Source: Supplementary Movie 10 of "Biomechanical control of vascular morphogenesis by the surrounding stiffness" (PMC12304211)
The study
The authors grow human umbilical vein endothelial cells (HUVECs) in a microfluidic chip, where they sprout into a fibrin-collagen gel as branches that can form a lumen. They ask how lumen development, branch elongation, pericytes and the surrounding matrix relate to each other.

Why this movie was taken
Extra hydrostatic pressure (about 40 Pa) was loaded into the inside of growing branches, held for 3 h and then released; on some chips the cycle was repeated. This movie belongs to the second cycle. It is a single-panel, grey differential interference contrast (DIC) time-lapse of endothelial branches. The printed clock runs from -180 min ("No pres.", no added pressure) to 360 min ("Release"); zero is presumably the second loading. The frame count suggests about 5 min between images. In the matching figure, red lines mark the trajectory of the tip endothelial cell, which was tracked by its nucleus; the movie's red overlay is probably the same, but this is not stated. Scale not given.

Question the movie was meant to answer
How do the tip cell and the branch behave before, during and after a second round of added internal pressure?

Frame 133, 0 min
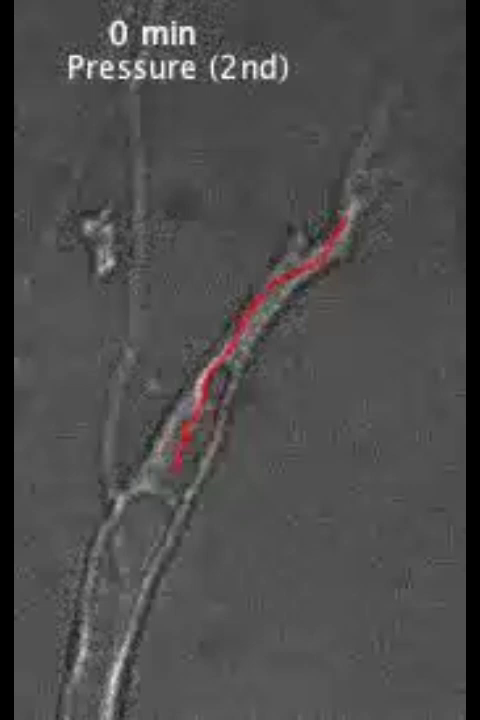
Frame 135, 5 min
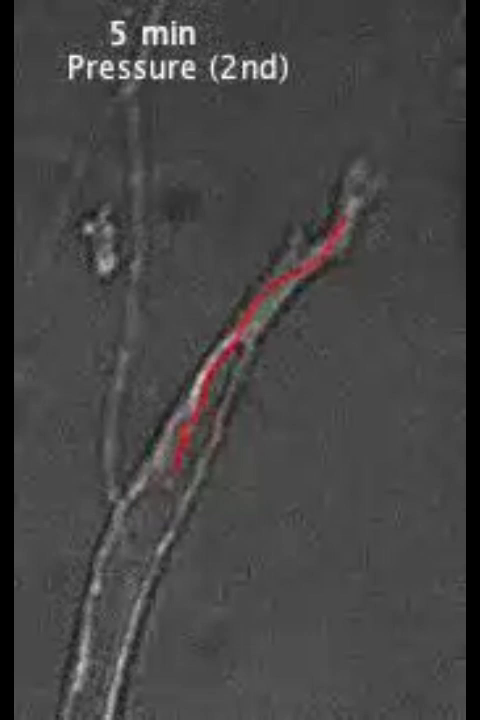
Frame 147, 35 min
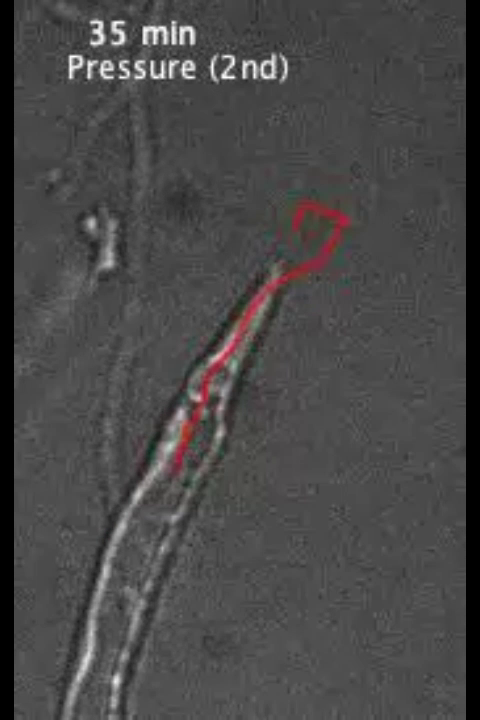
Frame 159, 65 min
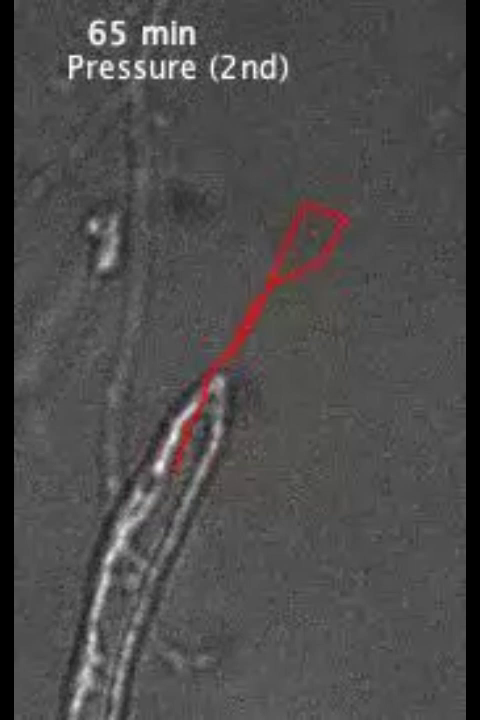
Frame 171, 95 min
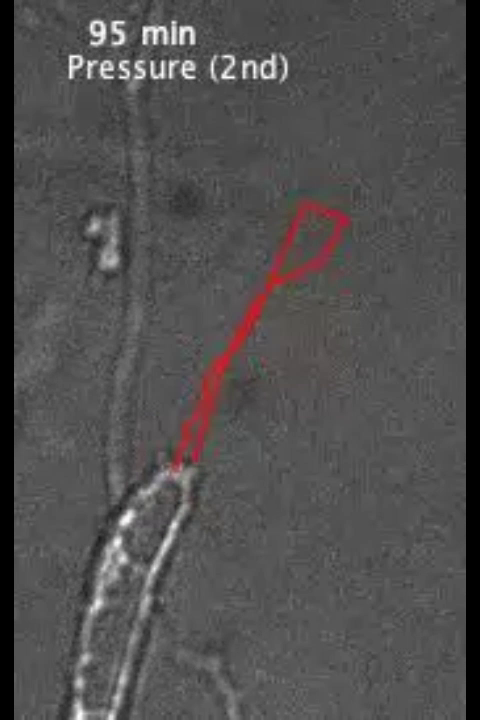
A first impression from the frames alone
The tip starts to withdraw within 5–10 min of loading, about an hour before the stalk measurably widens. Seen: the far end of the leading process is lost by 5 min and the front is clearly shorter by 10 min. The stalk keeps its outer width for the first half hour or more and is only clearly broader by about 95 min. Known: in pressurised on-chip sprouts elsewhere, wall stretch and raised membrane tension weaken leading-edge protrusion. Inference: if visible stretch caused the brake, widening should come first. The reverse order suggests that the tip senses a stretch too small for DIC, that a fast signal (calcium, mechanosensitive channels, Rho/ROCK) acts first, or that the late widening is partly bunched cells and so a consequence of the retreat. Withdrawal unrelated to pressure is not excluded in a single branch.

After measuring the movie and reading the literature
Early tip retreat real; "before widening" unproven
When the inside of a growing capillary sprout is pressurised its tip does start to withdraw within about 10–15 minutes, but the claim that this precedes stretching of the vessel cannot be drawn from this movie, because no image was taken during loading and the vessel's channel already looks wider in the first image afterwards.

What this movie cannot do comes first: it has no image during loading, and focus changes at the restart, so it cannot order stretch and retreat in this branch.

The tip part of the observation holds. The front is behind its pre-load position by 10 min, about 13 µm behind at 15 min and 43 µm at 60 min (eye readings). The loss between 0 and 5 min may partly be focus. The one other loaded movie also shows an early loss of the leading process, though the red line covers part of it. The one control branch stalls but does not shorten, then grows.

The width part is half right. The outer contour is back to or below its pre-load value at 10–30 min in 9 of 11 stalk sections. But the first image after loading differs: the gap between the bright lumen walls is larger at 10 of 11 sections, and the outer width at 5 of 11. Much of this fades within 10–30 min, and a refocus in the control alone moves the gap by up to 9 px, so only the larger steps (7 of 11) mean much.

The interpretation needs widening to come late in general. It does not. In Movie 8 the outer width is up in the first loaded image at 10 of 11 sections and stays above pre-load at 11 of 11 through 30 min, with the same focus caveat. The authors measured lumen area before and after loading in 12 branches and found it raised, and they restarted imaging only after loading. The simplest account, about 70%, is that the fast expansion had finished before frame 133. Taking frame 133 as baseline leaves it out. Earlier work on this chip reports immediate expansion and immediate loss of Arp2/3 from the leading edge. A fast signal after stretch remains possible and untested, as does any mechanism here.

The late widening starts at 50 min near the tip and reaches the base of the view at 100 min, in near-perfect order across 11 sections of this one branch. At three sections it only restores the earlier width. Movie 8 shows a weaker order in 9 of 11 sections and a plateau. Bunching of cells during retreat would fit, as the first reader allowed, but was not measured.

A side result: the published curve for this branch peaks near 30–35 min, the movie's front at 0 min; the ends agree.

Overall: early retreat is real and already reported; its supposed lead over stretching is most likely a product of when imaging restarted.

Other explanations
1. A signal or sub-visible stretch stops the tip before visible widening (first reader). For: in this branch outer width is not raised at 10–30 min at 9 of 11 sections. Against: Movie 8 widens first (10 of 11 sections at 0 min); group data in Fig. 3c. About 15%. A fast signal downstream of stretch is untested and fully compatible.
2. The lumen step in the main movie is mostly refocusing. For: brightness, contrast and position jump; control refocus gives up to 9 px; the step fades by 10–30 min at most sections. Against: 7 of 11 steps exceed 9 px; Movie 8 outer width stays up. About 35% for this movie. It would leave the order untestable here, not support the claim.
3. Withdrawal unrelated to pressure. Against: second cycle 11 loaded vs 6 controls; first cycle 21 vs 19; the Movie 9 branch stalls but does not shorten. For: some control tip cells slow or stop too (Supp. Fig. 6b). About 5%.
4. The 0-to-5 min tip loss is a focus effect: about 40% for that step only.
5. Late widening is slow wall creep, not cell bunching. For: in Movie 8 widths plateau rather than pass as a bulge. Against: near-ordered tip-to-base onset in the main movie. About 40%.

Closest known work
PMC9098626 (opened; same group, same chip): pressure 'immediately induced vessel expansion'; Arp2/3 complexes left the leading edge 'immediately after loading', before loss of F-actin (images at 20 min, 1 h, 4 h), and not when outside pressure balanced it. Same: fast expansion and fast failure of the leading edge. Differs: fixed samples for actin, ~1.2 mmHg, no 5-min comparison of tip with width.
PMC12304211 (source, opened): immediate expansion, prompt tip stop and retraction.
PMC4900667 and PMC11841990: openings from search only, not opened.
Left as new: only the tip-to-base order of the late widening in one branch, and the mismatch between Supp. Fig. 7a and the movie.

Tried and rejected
First width measure at 5 sections was replaced by smooth edge tracking at 11: my first statement that the lumen step holds at every section was too strong, as y=690 is small and y=500 within scatter. First Movie 8 and Movie 9 widths mis-assigned edges and were redone; Movie 8 y=604 still mis-tracks before loading. In the control, from the last no-pressure image to 0 min (frames 134 to 136) the gap changed -1.5, -5.5, -8 and +1 px, no widening in 3 of 4. Its refocus comes later (frame 140) and gives +9, +4.5, +3.5, +2. Red overlay as tip position: rejected, it lies in empty gel at 15–40 min. Release step in the main movie: the branch end lies in the section, not usable. The 4-px onset threshold was my choice; no other was tried.

